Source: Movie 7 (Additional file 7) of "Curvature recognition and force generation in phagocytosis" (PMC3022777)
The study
The authors feed Dictyostelium discoideum cells living budding yeast from a Saccharomyces cerevisiae mutant arrested in budding. Each budded particle has two convex lobes (mother cell and bud) joined by a concave neck. They film how fluorescently tagged proteins behave while a cell interacts with such particles.

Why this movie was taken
To follow IBARa, a Dictyostelium protein with an I-BAR domain (a type known to bind outward-curving membranes) and an SH3 domain. The cell, a transformant of strain AX2-214 as far as stated, expresses IBARa-GFP; brightness reports where this protein is. Single-panel confocal fluorescence, shown in grey in the supplied frames; unlabelled yeast is not directly marked in them. Cells were under a thin agarose layer. Frames are 0.5 s apart; the file seems to repeat frames (549 frames). No clock is visible in the supplied frames. Scale bar 10 µm.

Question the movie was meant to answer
Where is IBARa-GFP in the cell while it interacts with a budded yeast, and does its distribution change over time?

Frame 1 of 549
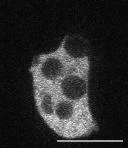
The Dictyostelium cell is a professional phagocyte, and here it appears to be starting to engulf a particle at its upper end. Normally, contact with a particle triggers actin polymerisation beneath the membrane, which pushes a cup rim around the particle until the membrane closes and a phagosome pinches off inside. A budded yeast complicates this, because the advancing membrane must follow a convex lobe, then the concave neck, then a second lobe. I-BAR domains are known to bind outward-curving membranes, and SH3 domains commonly bind partners that regulate actin, so IBARa could plausibly link membrane shape to the cytoskeleton. The experiment asks whether and when it gathers there.

At present IBARa-GFP is mostly diffuse in the cytosol, with no convincing enrichment along the plasma membrane or the cup. The cell's upper surface is moulded around a dark, rounded body about 4 µm across, probably one yeast lobe, and a thin cytoplasmic extension climbs one flank, so the cup looks partial and lopsided. No neck or second lobe can be identified yet. Several rounded compartments inside exclude the protein; the larger ones are probably phagosomes holding earlier yeast, though vacuoles or the nucleus could account for some. None has a distinct IBARa rim.

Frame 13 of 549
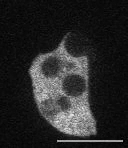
Engulfment barely advances over these 6 s. The thin cytoplasmic extension along one flank of the particle becomes slightly thicker and about half a micrometre longer, while the opposite flank still ends in a blunt corner, so the cup remains open and lopsided in this plane. Actin polymerisation is probably pushing the extension, but it is not labelled here. IBARa-GFP stays cytosolic: the extension is no brighter than the cell body, and neither the cup nor the internal compartments gain a rim. Partial uptake of one lobe has therefore not visibly recruited it.

The clearest change is inside the cell. The lower round compartment widens slightly to about 2.6 µm, then narrows to about 1.9 µm, and its irregular neighbour becomes paler and less defined. A yeast wall would not change size this fast, so these compartments are either drifting through the optical section or are fluid vacuoles emptying. Meanwhile, cytoplasm fills out the shoulder beside the cup, showing that the cell remains motile.

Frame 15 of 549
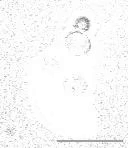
The Dictyostelium cell has so far engulfed only the near lobe of what now looks like a budded yeast. A ring about 4 µm across, probably the mother, sits in the cup, and a smaller one about 2 µm across, probably the bud, points away from the cell, with the neck between them. The thin extension therefore runs up one flank of the mother lobe and ends short of the neck, while the other side of the cup covers little more than the lobe's base. The cup rim has yet to meet the concave surface, where the membrane would have to reverse its curvature.

This bright frame is most likely a brief transmitted-light exposure, which reveals the refractile yeast but swamps the fluorescence. It therefore says nothing about IBARa-GFP, which was still cytosolic with no cup enrichment just before. The lower internal compartment had not recovered its width by then, so either a shift in optical section or an emptying vacuole remains possible.

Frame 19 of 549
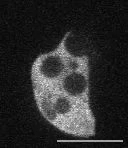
Engulfment has not visibly progressed in these two seconds, and the cell still holds the mother lobe in a lopsided, open cup. The thin extension now ends close to the mother's far shoulder, roughly 2 µm short of where the neck was outlined, while the opposite rim stays blunt at the lobe's base. The membrane therefore still borders only a convex surface in this plane. IBARa-GFP remains cytosolic, with no brighter line at the cup base, along the extension or at its tip. This early cup shape alone is evidently not enough to concentrate it detectably.

The lower compartment stays near 1.9 µm across, so it is neither shrinking further nor refilling. Two larger ones, each about 3.2 µm, are close to a yeast mother in size, and the speckled outline in the transmitted-light exposure lay over one of them, so that one at least is probably a phagosome holding yeast. None has an IBARa rim, so any recruitment during their own uptake did not persist.

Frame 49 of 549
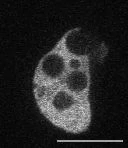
The cell is now extending its cup around the particle. The thin extension along the mother lobe lengthens by about 1.5 µm over 15 s and bends over the lobe's far curve, while its base broadens as cytoplasm fills the notch beside it. Actin polymerisation probably drives this advance, with the membrane held against the yeast wall. On the opposite flank, a faint patch appears beyond the lobe and gradually becomes clearer. It is probably a second part of the cup or a nearby protrusion, thin or partly outside the optical section, so the cup may be less lopsided than it looked in this plane. It lies roughly at right angles to the direction in which the bud was outlined, so it probably does not border the bud unless the yeast has rolled.

IBARa-GFP still shows no convincing enrichment: the extension resembles the cytosol, and the patch is dimmer. The pointed corner opposite the cup retracts and rounds, perhaps as cytoplasm shifts toward the cup.

The lower compartment fades, then darkens and widens to about 2.7 µm, consistent with movement through the focal plane, though a refilling vacuole remains possible.

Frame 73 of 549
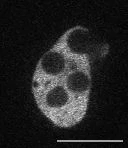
The Dictyostelium cell is still advancing its cup along one flank. The extension grows about 1 µm in 12 s and now hooks over the mother lobe's far shoulder, bringing its tip closer to the presumed neck. Across the particle, the faint patch sharpens into a crescent, then a more compact spot about 4 µm from the mother's centre. It lies well to the side of where the bud was outlined, so it is more likely a thin flap of the cup's other flank, or a separate protrusion reaching the section from another plane, than membrane wrapping the bud. No link to the cup is visible.

IBARa-GFP still shows no convincing enrichment. The patch brightens to about two-thirds of the cytosolic level, so more cytoplasm in the section is explanation enough.

The rear retracts by almost 1 µm, probably through cortical contraction as the cell shifts toward the cup. The lower compartment moves the same way yet holds at about 3 µm, favouring a solid phagosome or the nucleus over an emptying vacuole. The small compartment beneath the cup fades, perhaps by leaving the section.

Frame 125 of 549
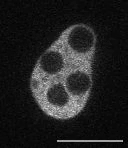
The Dictyostelium cell now surrounds the visible yeast lobe in this plane. The extension sweeps over the far shoulder and joins cytoplasm on the opposite flank within about 6 s, then the contour stays continuous. Actin-driven rim advance is the likely engine, but one section cannot show that the cup has sealed. No neck or bud is visible where expected; the particle may have tilted, with its bud above or below the section. The patch on the opposite flank vanishes as the rim closes there, so it may have left the plane, retracted or merged with the closing wall.

IBARa-GFP still marks neither the advancing edge nor the meeting point: the thin rim is about 0.6 times as bright as the cytosol, as expected from a thin layer. Surrounding a convex lobe therefore brings no detectable recruitment.

The rear retracts by about another micrometre, consistent with cortical contraction. The lower compartment changes its long axis while staying similar in size, suggesting rotation or deformation.

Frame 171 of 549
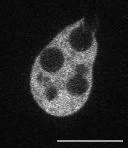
The Dictyostelium cell has not finished engulfing the yeast. The thin roof over the mother lobe breaks about 8 to 10 s into this 23 s interval, and the gap widens to about 2.5 µm. This gap faces where the neck and bud were outlined earlier, so the continuous contour I described was probably not a sealed phagosome. The mother and the nearby large compartments hold their widths while the gap opens, so a shift in section level is an unlikely cause; the rim may have retracted locally, or the yeast may have turned to bring the cup mouth into view. One flank now tapers to an outward-pointing tip instead of hugging the lobe, perhaps starting to follow the neck, but the bud is still not clear.

IBARa-GFP remains cytosolic, with no convincing enrichment at either rim.

Inside, only in the last two to three seconds does the lower compartment's profile narrow to under 2 µm, while a paler second lobe appears abruptly beside a large one. That pair could be a budded yeast tilting into the section or two adjoining compartments; a shift in section level may be beginning.

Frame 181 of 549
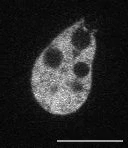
The Dictyostelium cell's cup now seems to reach the concave neck, where IBARa-GFP may already be gathering. Within 5 s, a short inward spur appears just inside the tapered rim, at the far end of the mother lobe, and it persists. The opposite rim gains a small outward flare. The spur and flare narrow the gap over the mother lobe to roughly 1 µm, while the rim tips point outward around a dark notch where the bud probably sits. This is the outline expected if membrane dips into the neck and begins to follow the bud.

The spur is about as bright as the cytosol, or slightly brighter, whereas thin rims elsewhere were dimmer, so this is the first hint of recruitment. Its sudden appearance does not time the onset, however: within the same 2 to 3 s the mother lobe narrows from about 3.6 to 3.1 µm and the three large compartments shrink with it. The optical section has therefore jumped, and the spur could already have been there.

The small lobe beside the shrunken large compartment sharpens to about 2.4 µm; the pair could still be a tilted budded yeast.

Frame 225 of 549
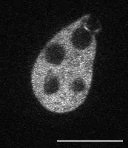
The cell now concentrates IBARa-GFP at the yeast neck, turning the earlier hint into convincing recruitment. Over 22 s, the spur at the mother-bud junction strengthens from about cytosolic brightness to 1.5 times it and lengthens to about 1 µm. The mother's profile stays at 3.1 to 3.2 µm throughout, so this gain is not a focal shift. A layer this thin should look dim if it held only cytoplasm, so the protein is probably bound there. From the spur a much fainter band crosses between mother and bud to the opposite flare; at about half the cytosolic brightness, it could be plain cytoplasm. The section may therefore graze a collar that bulges into the neck. I-BAR domains are known to favour this direction of curvature, though mammalian IRSp53's prefers tubes of about 18 nm radius [PMC4634128], far tighter than a yeast neck is likely to be; SH3-mediated binding or actin could contribute.

The flank extension advances about half a micrometre alongside the bud, now a dark body about 2.2 µm across. The bud's faint outline on its free side, about a tenth of cytosolic brightness, is too weak to show that a cup covers it.

The 2.4 µm compartment against the plasma membrane shrinks away over about 6 s while its neighbour and the mother lobe keep their sizes. That weakens the tilted-budded-yeast idea and suggests contractile-vacuole discharge, or local movement out of section.

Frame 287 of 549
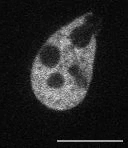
The cell's IBARa-GFP enrichment at the yeast neck proves transient, at least in this section. It peaks at about 1.8 times cytosolic brightness 2 to 4 s into this interval and stays strong for some 8 s, falls to the cytosolic level after about 17 s, thins to a faint arc between mother and bud, and is no longer distinguishable at the end (31 s). The cytosol stays similarly bright, so bleaching is an unlikely cause. The mother lobe holds its 3.2 µm profile through the decline, so a sustained focal shift is also unlikely. IBARa probably dissociates, perhaps as the membrane slips off the concave neck or local curvature relaxes, although a yeast turning about its own mother lobe could carry the collar out of section.

Bud enclosure is not visibly complete. Cytoplasm thickens the flank extension to about 1 µm near the bud, whereas its tip barely advances and the membrane opposite leaves only faint, shifting traces without enrichment.

The rear draws in by about 0.5 µm. Deeper inside, a small compartment becomes an oblique, two-part profile about 3.5 µm long. A contractile vacuole changing shape or merging with another could do this, as could an ingested budded yeast rotating into view; neither part gains an IBARa rim.

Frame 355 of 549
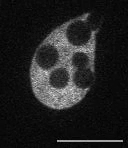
The cell still holds the yeast by its mother lobe, with the cup mouth stalled near the neck and the bud not visibly enclosed. Over 34 s, the mother regains a round, 3.8 µm profile, as wide as before the neck line came into view, so the section has moved back toward the mother's middle. A short inward spur stands opposite an outward-flaring rim, outlining the neck again, while the flank extension thins and its tip does not advance. Only faint traces skirt the bud.

IBARa-GFP at both neck edges is close to cytosolic brightness, far weaker than the earlier line. This fits release from the membrane, but the section now cuts a different level, which showed no bright line earlier either, so the stronger evidence remains the fade seen while the section was steady.

Inside, the two-part profile resolves into lobes of about 2.5 and 3 µm joined at a waist, the larger pressed against the plasma membrane. This favours an ingested budded yeast, though touching vacuoles remain possible; its waist has no IBARa enrichment. The lower compartment shrinks, then widens to about 3 µm, together with other profiles, because the section shifts.

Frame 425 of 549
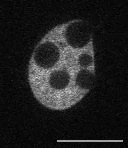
The cell makes no progress onto the bud, and its cup falls back from the neck. Over 35 s, both outward-flaring rims disappear: the flank tip first flattens against the mother lobe, while the opposite rim shrinks to a small knob and then vanishes. The flank tip ends about 1 µm further back and the opposite rim about 1.5 µm, leaving the mother's far side open in this plane. The membrane is probably retracting after failing to pass the concavity. Tilt could look similar, but the mother keeps its full width and the bud's very faint outline stays in view beyond the cup mouth.

IBARa-GFP in the knob starts at about cytosolic brightness and fades to half of it, and it shows no enrichment on the remaining, mostly convex rim. This fits neck-dependent binding.

Inside, cytoplasm now separates the two-lobed profile, and the smaller lobe shrinks to about 2 µm. That weakens my case for an ingested budded yeast, though rotation could hide its neck. The large compartment opposite widens to nearly 4 µm, so a small focal shift may contribute.

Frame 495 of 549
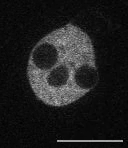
The Dictyostelium cell abandons uptake and releases the yeast. Over 35 s in all, the cup first becomes gradually shallower as the rim beside the mother lobe recedes and the mouth widens. Meanwhile the yeast pivots in the cup: the bud's very faint outline swings sideways toward the receding flank while the mother lobe stays seated. Then, within about one second, the mother lobe shifts outward and leaves the cup, and cytoplasm fills the hollow into a convex surface with a small peak. A faint two-lobed outline appears just outside the cell immediately afterwards, so the yeast has been let go rather than slipped above or below the section. The slow opening followed by a sudden exit suggests that adhesion fails at the end and cortical tension then probably rounds the surface.

IBARa-GFP remains cytosolic, with no convincing enrichment on the receding rim, the peak or the smoothed surface. Its only strong accumulation was therefore transient and at the neck, and retraction itself does not visibly recruit it.

The smaller lobe of the two-part profile shrinks away while its neighbour persists at about 3.4 µm. This further weakens the ingested budded-yeast reading and favours contractile-vacuole discharge or loss from the section.

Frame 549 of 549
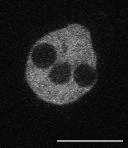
The cell does not resume engulfment after losing the yeast. Over 27 s, no lobe or cup returns where the particle had been, and the yeast's faint two-lobed outline lies just outside the cell, with the bud ring drifting by about a micrometre. The outline has less than a tenth of cytosolic brightness and is probably signal from the yeast wall itself. The peak carries a thin spike about 1 µm long, perhaps a last adhesion, which is withdrawn within about 20 s, and it broadens into a blunt lobe about 3 µm wide, with a shallow dip along its flank. This is probably actin-driven protrusion or cortical relaxation as the cell returns to ordinary motility.

IBARa-GFP stays cytosolic, with no enrichment at this outward-bulging front. Broad convexity of the cell surface is therefore not enough to recruit it, which fits its transient, local accumulation at the yeast neck.

Inside, two compartments remain round at about 3.9 and 3.4 µm, consistent with phagosomes holding rigid yeast and without an IBARa rim. The central one, slightly paler, keeps changing outline and long axis, which favours the nucleus or a soft vacuole over the solid phagosome I considered earlier, though an irregular body rotating could look similar.

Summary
Phagocytosis needs actin-driven membrane to advance over a particle. A budded yeast interrupts that path with a concave neck, where the membrane must bulge toward the particle. No repeated images were found apart from a few saturated by a brief light exposure, so times use 0.5 s per frame (274 s in all). From the start, the Dictyostelium cell holds one lobe, probably the mother, in a lopsided cup with IBARa-GFP cytosolic. The cup extends (frame 49, 24 s) and surrounds the lobe in this plane from about 44 s (still at frame 125, 62 s), but reopens toward the bud from about 70 s, so it had probably not sealed. IBARa-GFP is first seen at the neck at about 87 s, just as the optical section jumps. It then brightens in a steady section to 1.5 times the cytosol by 112 s, peaks at 1.8 times at about 114 s, returns to the cytosolic level by about 129 s and is lost by about 143 s. The cup stalls near the neck (frame 355, 177 s), recedes by 212 s, and the yeast pivots and is released within about one second at 246 s. Its faint outline then lies outside the cell. The cell forms a blunt protrusion (frame 549, 274 s).

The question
IBARa-GFP is mainly cytosolic and concentrates briefly where the cup meets the mother-bud neck. It is not enriched during uptake of the convex lobe (frames 1–171), appears as a possible spur at frame 181, and is convincing at frame 225. A fainter band and flare across the neck stay below cytosolic brightness. The line is gone by frame 287, and only near-cytosolic signal remains at the neck edges in frame 355. Receding cup, final protrusion and internal compartments show no enrichment. The movie answers both parts for this cell, with limits: the section jump hides when recruitment began, and although the rise and most of the fall occur while the mother's profile is steady, yeast rotation could still contribute to the fall. Neither membrane nor yeast is labelled. It does not show that curvature causes recruitment.

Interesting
1. The cell stalls at the neck and gives up the yeast about 100 s after IBARa-GFP fades. The concavity may be a checkpoint where uptake continues or reverses. Release is directly visible; any role for IBARa is a guess. In another cell of this study, MyoB and ArpC1 at a neck also disappear before release. Compare outcomes for many budded and round yeasts in wild-type and IBARa-null cells, using volumetric imaging with actin and membrane markers.

2. The narrow neck line is enriched, whereas broad outward bulges are not. Mammalian IRSp53's I-BAR domain sorts best to tubes of about 18 nm radius [PMC4634128], far tighter than a yeast neck is likely to be, so IBARa may need finer membrane folds or a local partner such as actin. I am moderately confident of the contrast, not its cause. Test particles with graded neck radii and I-BAR or SH3 mutants.

3. A small compartment near the plasma membrane shrinks away twice (about 94–100 s and 212–230 s) without an IBARa-GFP rim, while neighbouring profiles hold their size. It could be a contractile vacuole, whose discharge might coincide with uptake or release. Confidence is low, since local movement out of section could explain it. Use a vacuole marker, three-dimensional imaging and osmotic changes.

